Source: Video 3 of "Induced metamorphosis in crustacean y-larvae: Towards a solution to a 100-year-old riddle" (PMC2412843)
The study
Y-larvae (Facetotecta) are marine planktonic crustaceans whose adults are unknown. The authors collected them at Sesoko Island, Okinawa, exposed the last known larval stage, the y-cyprid, to the crustacean molting hormone 20-hydroxyecdysone (effective range 1.04–2.08 µM, 24–28°C), and recorded what followed by photography, video and electron microscopy.

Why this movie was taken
It records one live individual of the stage the authors call the ypsigon, just after it left its y-cyprid. The same specimen is in Figure 1B, a lateral view labelled 26 h after exposure to hormone. Light microscopy, single view, no fluorescent marker; colours are not reporters. The caption does not name the second object in view; from the text it is probably the spent y-cyprid cuticle. Species not given (undescribed). Frame interval, clip duration and magnification are not stated, and there is no clock or scale bar; the paper gives a ypsigon length of 300–400 µm.

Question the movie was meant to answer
What does the animal do after leaving the y-cyprid, and do its shape or position change?

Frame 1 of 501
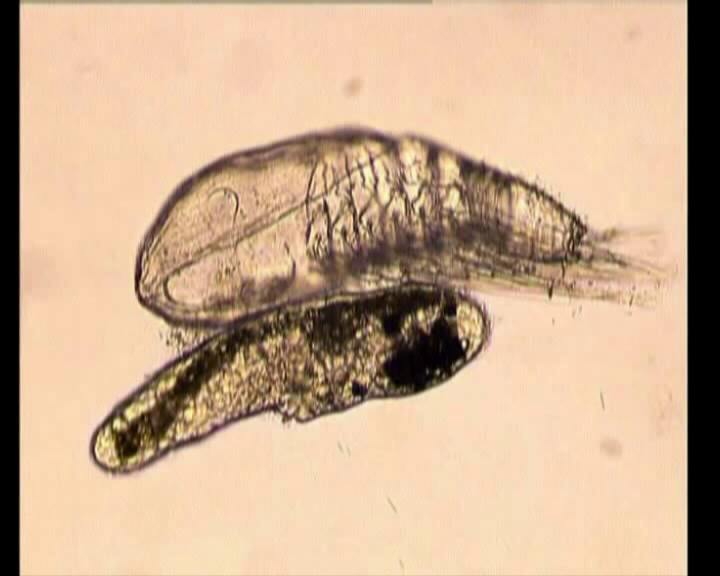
The ypsigon has shed the y-cyprid's swimming body and now lies beside what is almost certainly its own cast cuticle. That husk transmits light and looks empty, yet keeps a crustacean's exoskeleton: a headshield, ringed trunk segments, and a tapering hind end beside a trailing bundle of fine setae, probably from the thoracic swimming limbs. In arthropods generally, 20-hydroxyecdysone acts through the EcR/RXR nuclear receptor to make the epidermis detach from the old cuticle and secrete a new one. Here the added hormone presumably triggered that programme, and the molt produced a radically simpler body.

The ypsigon is a soft-looking, slug-shaped animal with no visible segments, jointed limbs or setae, bounded by a thin, smooth outline. Granular material, possibly yolk or lipid-rich cells, packs it almost throughout; the densest mass sits near its broader end and could be pigment or stored material, though opacity alone cannot tell. One flank bears a small, ragged bulge of uncertain nature. The body is gently bent and narrower at one end, but a single frame cannot separate resting shape from active contraction.

With no limbs to row or walk, any movement should have to come from the body wall. The movie tests whether this animal can deform and relocate itself.

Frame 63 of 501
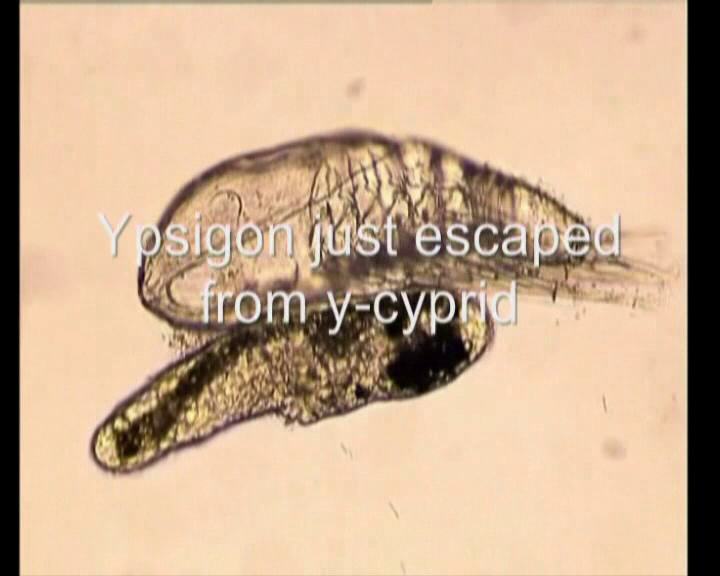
The ypsigon is holding still: its bent outline, the flank bulge and the dense internal mass keep the same arrangement. The few-pixel shift at the broad end is matched by the husk and the surrounding specks, so it is drift of the whole view rather than crawling. No bend or constriction travels along the body, and the granular contents do not visibly stream from one end to the other.

The title now on screen, "Ypsigon just escaped from y-cyprid", confirms that this is the freshly emerged stage and strengthens the reading of the neighbouring structure as its cast cuticle. It does not show how the animal got out.

This stillness does not mean the animal cannot move. It could be pausing between contractions, or the interval could simply be too short to catch one, since the frame timing is unknown. The unchanged pose does give a baseline against which a later bend would stand out.

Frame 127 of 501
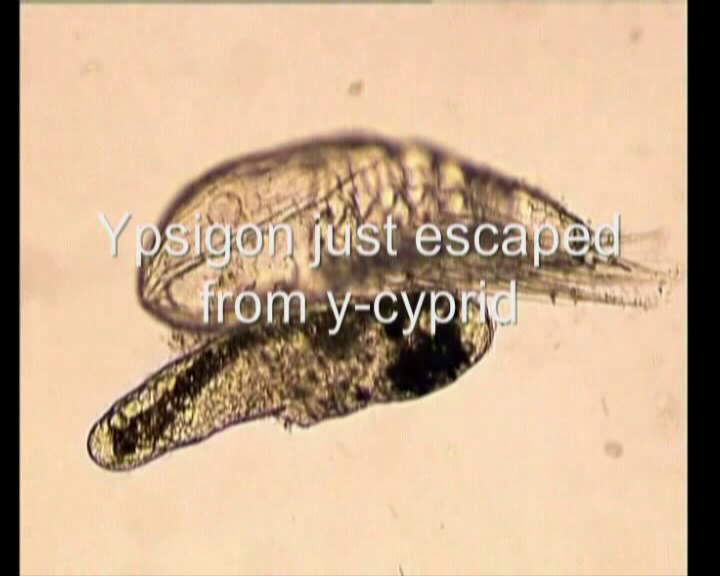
The ypsigon is still mostly at rest, but its narrow end may be starting to stretch. Late in the interval the tip advances slightly, by about one percent of body length, while the broad end, the husk and the surrounding specks stay put. This is unlike the whole-view drift noted earlier. The focus also changed, but before the tip moved, so a small extension of the body wall is plausible, though not yet secure.

The sharper focal plane shows how the narrow end is built: rounded, pale, refractile bodies are packed under a thin boundary around a darker lengthwise column. They could be large storage cells or lipid droplets, which fits the earlier suggestion of a reserve-filled body; the column could be denser tissue or a gut remnant, and light microscopy cannot decide. The changed texture there comes from refocusing, not from contents streaming. No bend or constriction travels along the body.

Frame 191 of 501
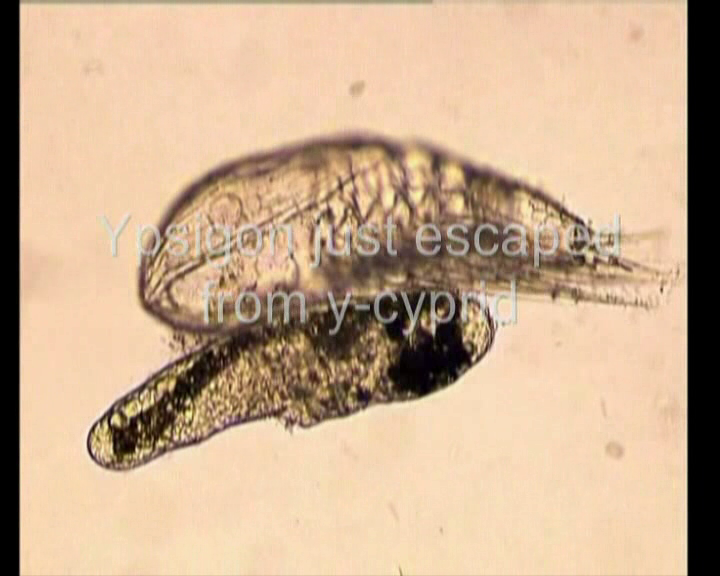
The ypsigon is at rest again. Its narrow tip neither advances further nor draws back, and the bend, the flank bulge and the dense mass near the broad end all stay in place relative to the husk. The slight tip advance noted earlier is therefore not part of a continuing stretch. It may have been a small extension that the body wall then held, or only an apparent shift, and this interval cannot decide between them.

No constriction passes along the body, and the granular contents and the darker column keep their arrangement, so nothing shows contraction pushing material from one end to the other. The animal is probably between bouts of muscle activity, although a soft, newly formed cuticle still settling after the molt could also limit movement. The husk is equally motionless, as expected of an empty exoskeleton. With the frame timing unknown, this pause says little about how active the animal can be.

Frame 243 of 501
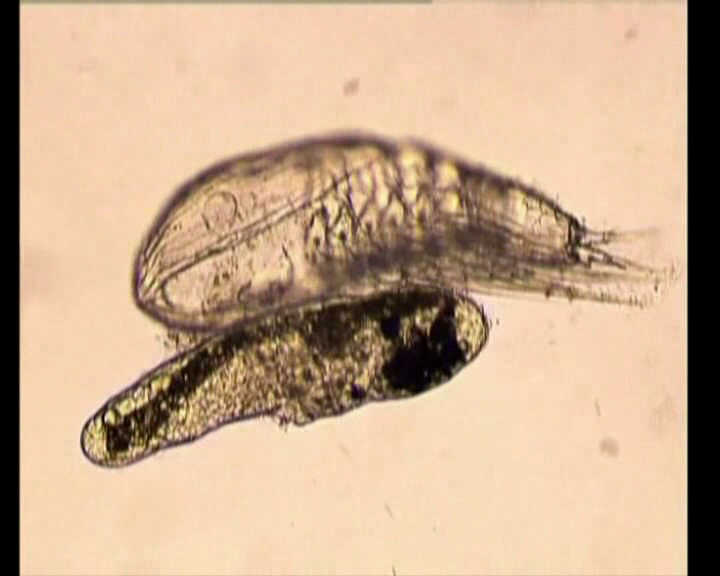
The ypsigon is still resting: its bend, narrow tip, flank bulge and dense internal clumps keep their positions relative to the husk. The small late displacement is shared by the animal, the husk and the surrounding specks, so it is drift and not locomotion. No bend or constriction crosses the body wall, leaving the earlier tip extension an isolated and still uncertain event.

With the title gone, the dark column of the narrow end can be followed as a band along the flank facing the husk, toward the clumps at the broad end. It could be a continuous tissue tract or just a thicker, denser part of the body. The apparent changes in granularity follow refocusing and reverse with it, so they do not show contents flowing.

Different focal planes also reveal the cast's segmented trunk framework and a largely clear headshield cavity. This supports the interpretation that the living tissue has withdrawn, leaving the jointed exoskeleton behind.

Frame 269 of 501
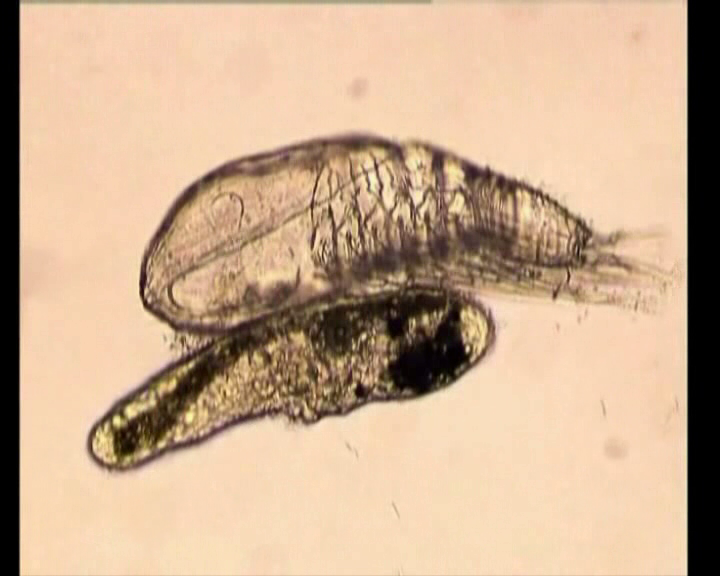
The ypsigon is still resting. Its narrow tip, broad end and flank bulge all shift together with the husk and the surrounding specks, so the whole view drifts and the animal neither crawls nor changes shape. The small tip advance noted earlier is still not repeated, which leaves it a weak hint of body-wall activity.

Refocusing adds some anatomy. The dark column in the narrow end persists through successive focal planes, so it probably has real depth and is not just a surface marking. Nearer the middle, beside the husk, a rounded darker mass stands out from the granular tissue; it could be an organ or a dense cluster of cells, and nothing here identifies it. No limbs or segment boundaries appear at any depth.

The cast, in contrast, now shows the headshield's hind margin and a run of trunk rings behind it. The contrast supports the earlier reading that the molt left this jointed armour behind and did not remodel it into the new body.

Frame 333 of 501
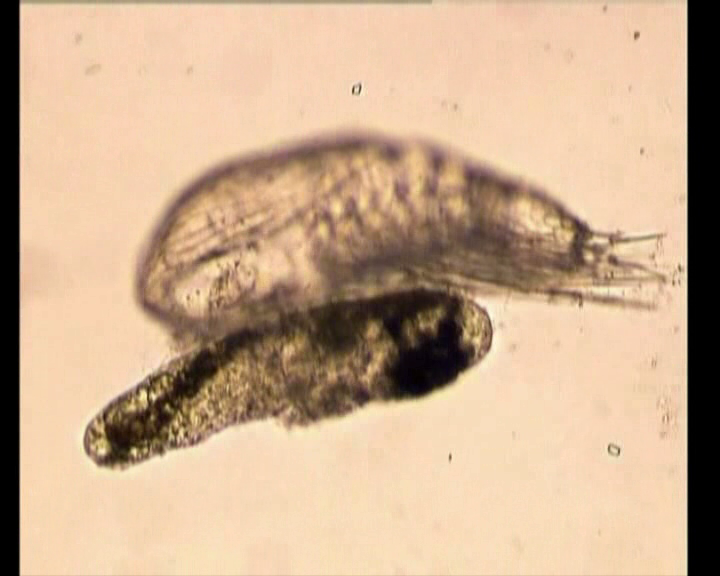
The ypsigon is still close to rest, but its narrow tip creeps a little further outward and toward the husk, by about one percent of body length. Most of this happens before the strong change of focus, while the broad end and husk keep pace with the drifting specks, so slow body-wall movement is likelier than blur, though the shift is near the limit of detection. It repeats the direction of the earlier tip advance, which makes that advance more credible. No contraction wave crosses the body.

The new focal planes show how the narrow end is organised. A dark strand runs obliquely back from near the tip, with pale refractile bodies between it and the husk-facing wall and finer granules filling the opposite flank. The body is therefore regionally differentiated inside despite its plain exterior, although the strand could be a gut remnant, a cell cord or simply dense tissue. The sharper grain comes from refocusing, not from contents moving.

The cast is not perfectly clear. Small dark grains lie within the outline of its headshield, perhaps tissue or pigment left behind at the molt, or debris on its surface. Fine lines also cross the headshield, probably cuticular ridges, and stiff setae still project behind the trunk.

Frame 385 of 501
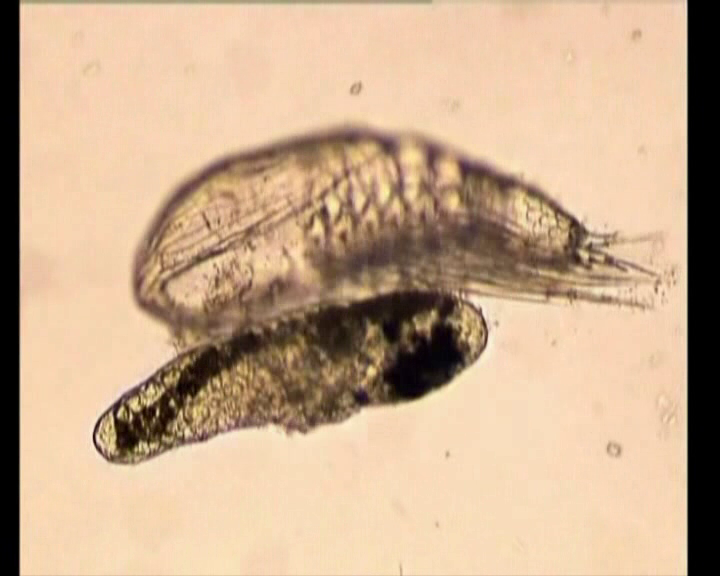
The ypsigon now gives the first convincing sign of active shortening. After holding its length for most of the interval, it draws its narrow tip back toward the middle in one short burst over a few frames near frame 379, by roughly two percent of body length, and then keeps the gain. The husk, the broad end and the free specks barely move during the burst, so the body shortens and is not simply sliding along. A small inward shift of the broad end afterwards is shared by the husk while the focus changes, so it does not count as contraction.

The likely cause is contraction of lengthwise muscle in the body wall, though no muscle is visible and elastic recoil remains possible. The retraction also reverses the slow outward creep of the tip, which fits a body wall that can be lengthened and shortened in turn.

Within the narrow end, the refractile bodies now show crisp, polygon-like borders, consistent with closely packed large cells or storage droplets. No travelling constriction follows yet, and the animal stays beside its cast.

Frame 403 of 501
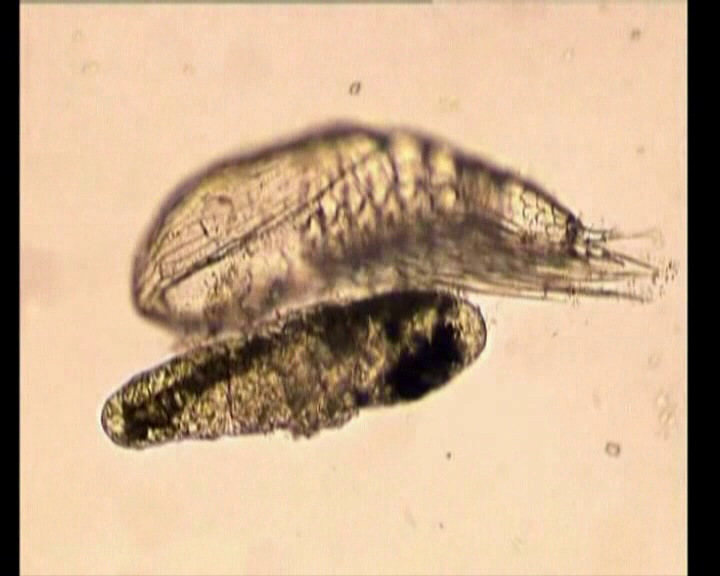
The ypsigon is now clearly moving under its own power: it straightens its bent body by swinging the narrow end toward the husk, by about four percent of body length, while drawing the tip back slightly. The broad end stays nearly in place, so the body deforms without crawling away; the cast's dorsal side only begins to edge away, by about one percent, late in the swing. The swing continues across the interval, and the flank facing away from the husk loses much of its hollow.

As the swing begins, a thin transverse line appears on that flank, running from a small pucker at the margin toward the dark column, and it persists. It is probably a fold in the flexible cuticle, or a wall pulled in by a contracting muscle strand. Refocusing could have sharpened it, but not produced the swing.

Shortening together with unbending suggests uneven contraction of body-wall muscle on the two flanks, and a sustained movement makes the elastic recoil I considered earlier less likely. The crease stays put, so this is not yet a travelling wave.

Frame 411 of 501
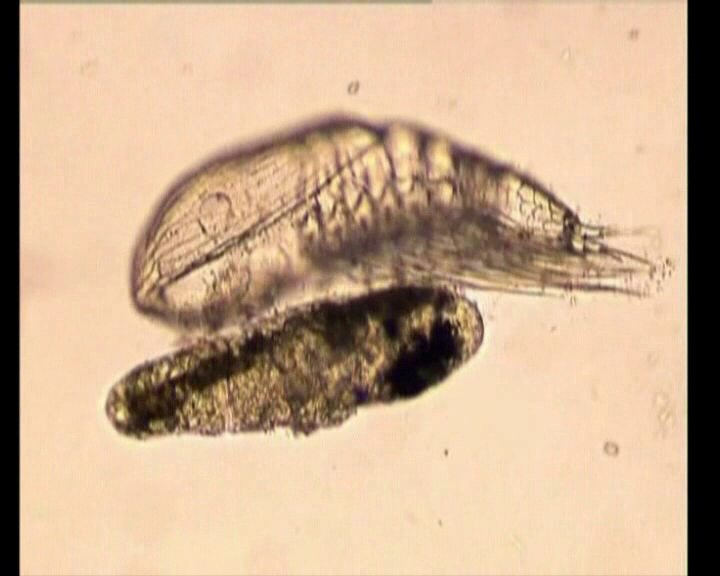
The ypsigon continues the same stroke, swinging its narrow end a further two to three percent of body length toward the husk and drawing the tip back by between one and two percent. The movement does not rebound. The husk now moves too: its dorsal side shifts away from the animal by nearly two percent of body length and its hind end by about one, while the free specks stay almost fixed. The broad end follows in the same direction by about one percent. The animal may be shoving the light, empty cast aside as it unbends against it, although a gentle water current could carry both.

The narrow end now looks blunter, and the flank facing away from the husk is nearly straight. This fits lengthwise muscle shortening more on the husk-facing side, with the packed contents probably acting as a nearly incompressible fluid that widens the tip as it retracts. The dark column swings along with the body wall, with no clear streaming of grains.

The transverse line stays in place but fades inward, leaving a pale streak near the margin. Straightening should stretch this flank, so a fold there might be opening, although a focus change could also soften it. A travelling constriction is still absent.

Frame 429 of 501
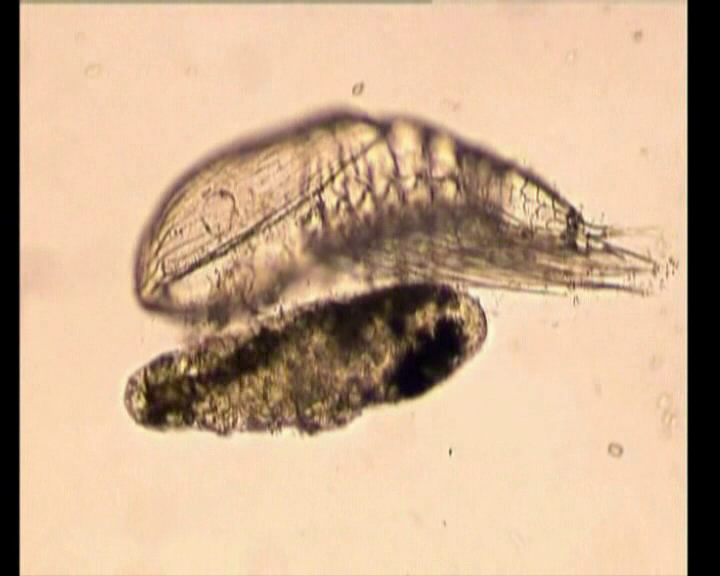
The ypsigon has shifted from mainly bending to mainly shortening. Its narrow tip withdraws steadily, taking about four percent off the body length. The swing toward the husk continues, but more weakly. The broad end also moves toward the husk side by about one percent of body length, and the husk's dorsal edge retreats by about one and a half percent, while the specks do not share that movement. Animal and cast are thus being displaced together, which fits the body pressing on the husk but would also fit a slow current.

The narrow end becomes stubbier, with a more pronounced shoulder on the husk-facing side, and the opposite margin looks more puckered. This fits lengthwise muscles now shortening on both flanks, with a soft cuticle bunching over displaced contents. The muscles themselves remain unseen. The dark column is drawn back and appears compacted with the surrounding tissue, so it deforms with the body; refocusing could account for some of its altered texture.

The pale streak on the far flank disappears even as the body shortens, so my suggestion that stretching opened a fold there is less secure. The shortening stays concentrated in the narrow half, with no travelling constriction or sustained crawling.

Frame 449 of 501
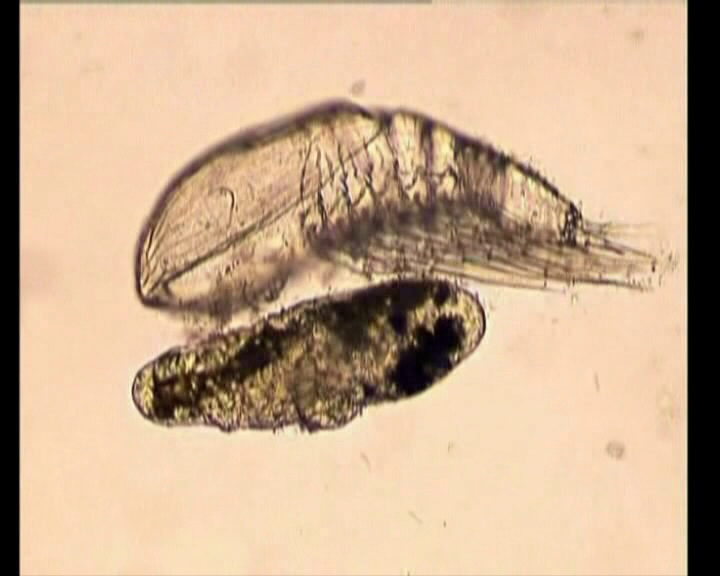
The ypsigon keeps shortening, but more slowly. Its narrow tip draws in by about another two percent of body length, mostly in the first half of the interval, and then only creeps. The tip holds its gains without rebounding, which fits lengthwise muscle staying contracted against the packed contents, although a soft cuticle could also be slow to spring back.

The empty cast is meanwhile turning. Its dorsal edge shifts away by about two percent of body length, roughly twice as far as its hind end, while the front tip hardly moves, and more of the limb bundle shows below the trunk. It therefore seems to roll about its long axis as well as tilt. The animal's broad end moves the same way by under one percent, and the specks stay put, so contact with the animal or a water current is acting on the husk.

The flank bulge now shows a rounded border that continues inside the body. Contents pushed outward by the shortening could accentuate it, but the border sharpens with a late refocus, so it may simply have come into view. The dense mass at the broad end resolves into separate clumps, arguing against a single compact organ. In the cast, sharp trunk segment edges come into view, with no living tissue evident among them.

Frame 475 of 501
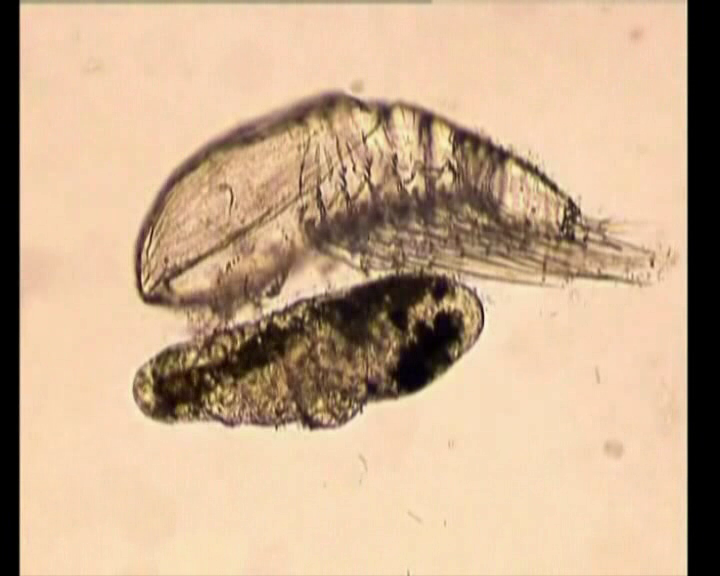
The ypsigon has stopped shortening and holds its contracted shape. Its narrow tip stays blunt, and body length changes by no more than about one percent, too little to count as a further stroke. The tip does not re-extend either, so lengthwise muscle is probably still keeping tension, although a soft cuticle that has settled around the displaced contents would look the same. The whole animal shifts sideways by about one percent of body length together with the cast, whose dorsal edge moves nearly twice as far. The specks stay in place, so this is a real displacement of both and not drift of the view; with the body shape held, the animal is probably being carried or settling, not crawling.

Through another change of focus, the rounded border at the flank bulge persists and can be traced well into the body around a paler granular region. This makes a real internal compartment or fold more likely, and a bulge created only by the recent contraction less so. The dark strand also remains, running back from near the tip, with no grains streaming past it.

As the cast rolls, its setae can be followed to a dark band beneath the trunk rings, probably the bases of the shed swimming limbs.

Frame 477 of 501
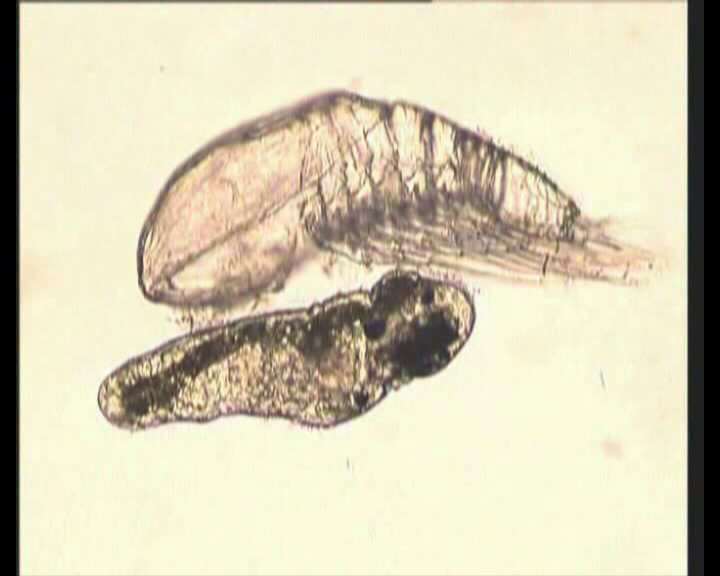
The ypsigon has re-extended and now carries a waist, but the recording was cut just before this view. Brightness and the animal's pose change in a single step, so neither the speed nor the path of the change can be known. The order is clearer: the husk sits and is rolled almost exactly as it was just before the cut, and quite unlike earlier, so this shot almost certainly follows soon after.

The shortened pose was therefore reversible. The body is about eight percent longer, almost all from the narrow end reaching outward, while the broad end sits slightly inward; it is still about eight percent short of its length before the contraction. Notches on both flanks set off the broad end with its dense clumps, and a pale transverse line runs between them. This is the first ring-like constriction seen, probably circular or transverse muscle squeezing the packed contents and lengthening the body, though the muscle is unseen and one view cannot show whether the waist travels.

The flank bulge is now a smooth swelling without its rounded inner border, so a temporary fold looks likelier than the fixed compartment I favoured, although focus also differs.

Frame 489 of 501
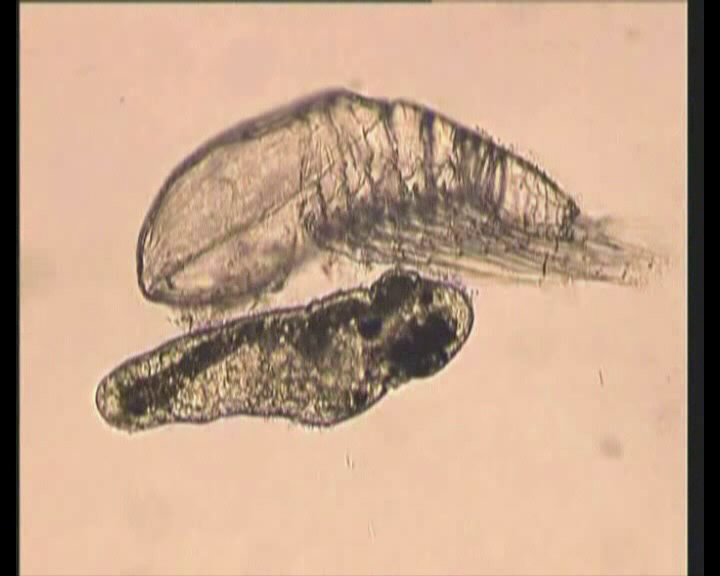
The ypsigon holds its extended, waisted shape. The notches on both flanks stay opposite the same internal clumps, so the constriction neither travels nor relaxes over this short interval. Sustained tension in circular or transverse muscle could hold it, as could a fixed fold in the soft cuticle. The narrow tip reaches outward by less than one percent of body length, too little to call another stroke, and the broad end hardly moves, so the animal stays beside its motionless cast.

The pale transverse line at the waist becomes fainter while the notches remain. Because the camera's brightness and colour balance drift at the same time, this is weak evidence for a fold opening. A compact, rounded dark spot just beside the waist keeps its place and edges. It could be pigment left from a larval eye, since y-cyprids have compound eyes, but nothing here identifies it. The granular contents show no streaming past the waist.

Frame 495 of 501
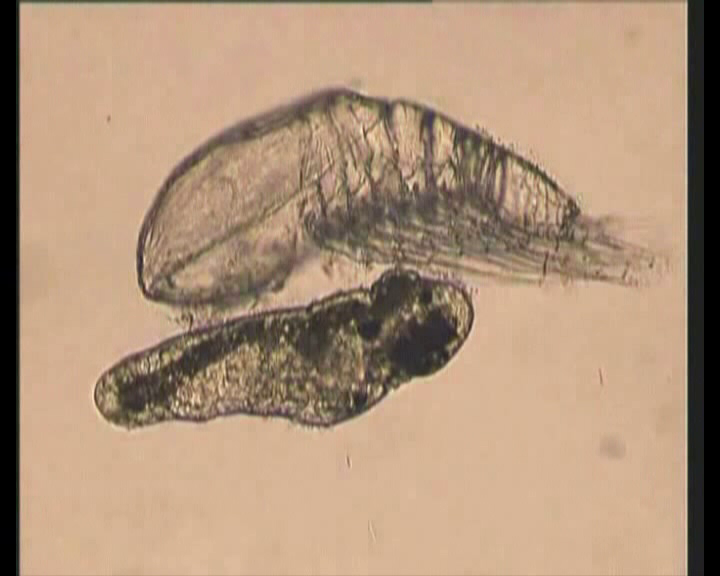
The ypsigon keeps its extended, waisted posture while its narrow end swings slightly toward the husk, by about one percent of body length. The tip gains almost nothing in length, no more than about half a percent, while the broad end and the cast move less. This is close to the limit of detection, but its direction repeats the swing seen during the contraction. Slightly stronger lengthwise tension on the husk-facing flank would explain it better than a general extension by circular muscle.

The two notches remain beside the same dense clumps, so the waist still does not travel as a peristaltic wave would. The pale line between them is hard to follow, and the dark spot beside the waist loses its crisp edge as the image darkens, which leaves its reading as an eye remnant no stronger. No grains stream past the waist, and the animal stays beside its cast.

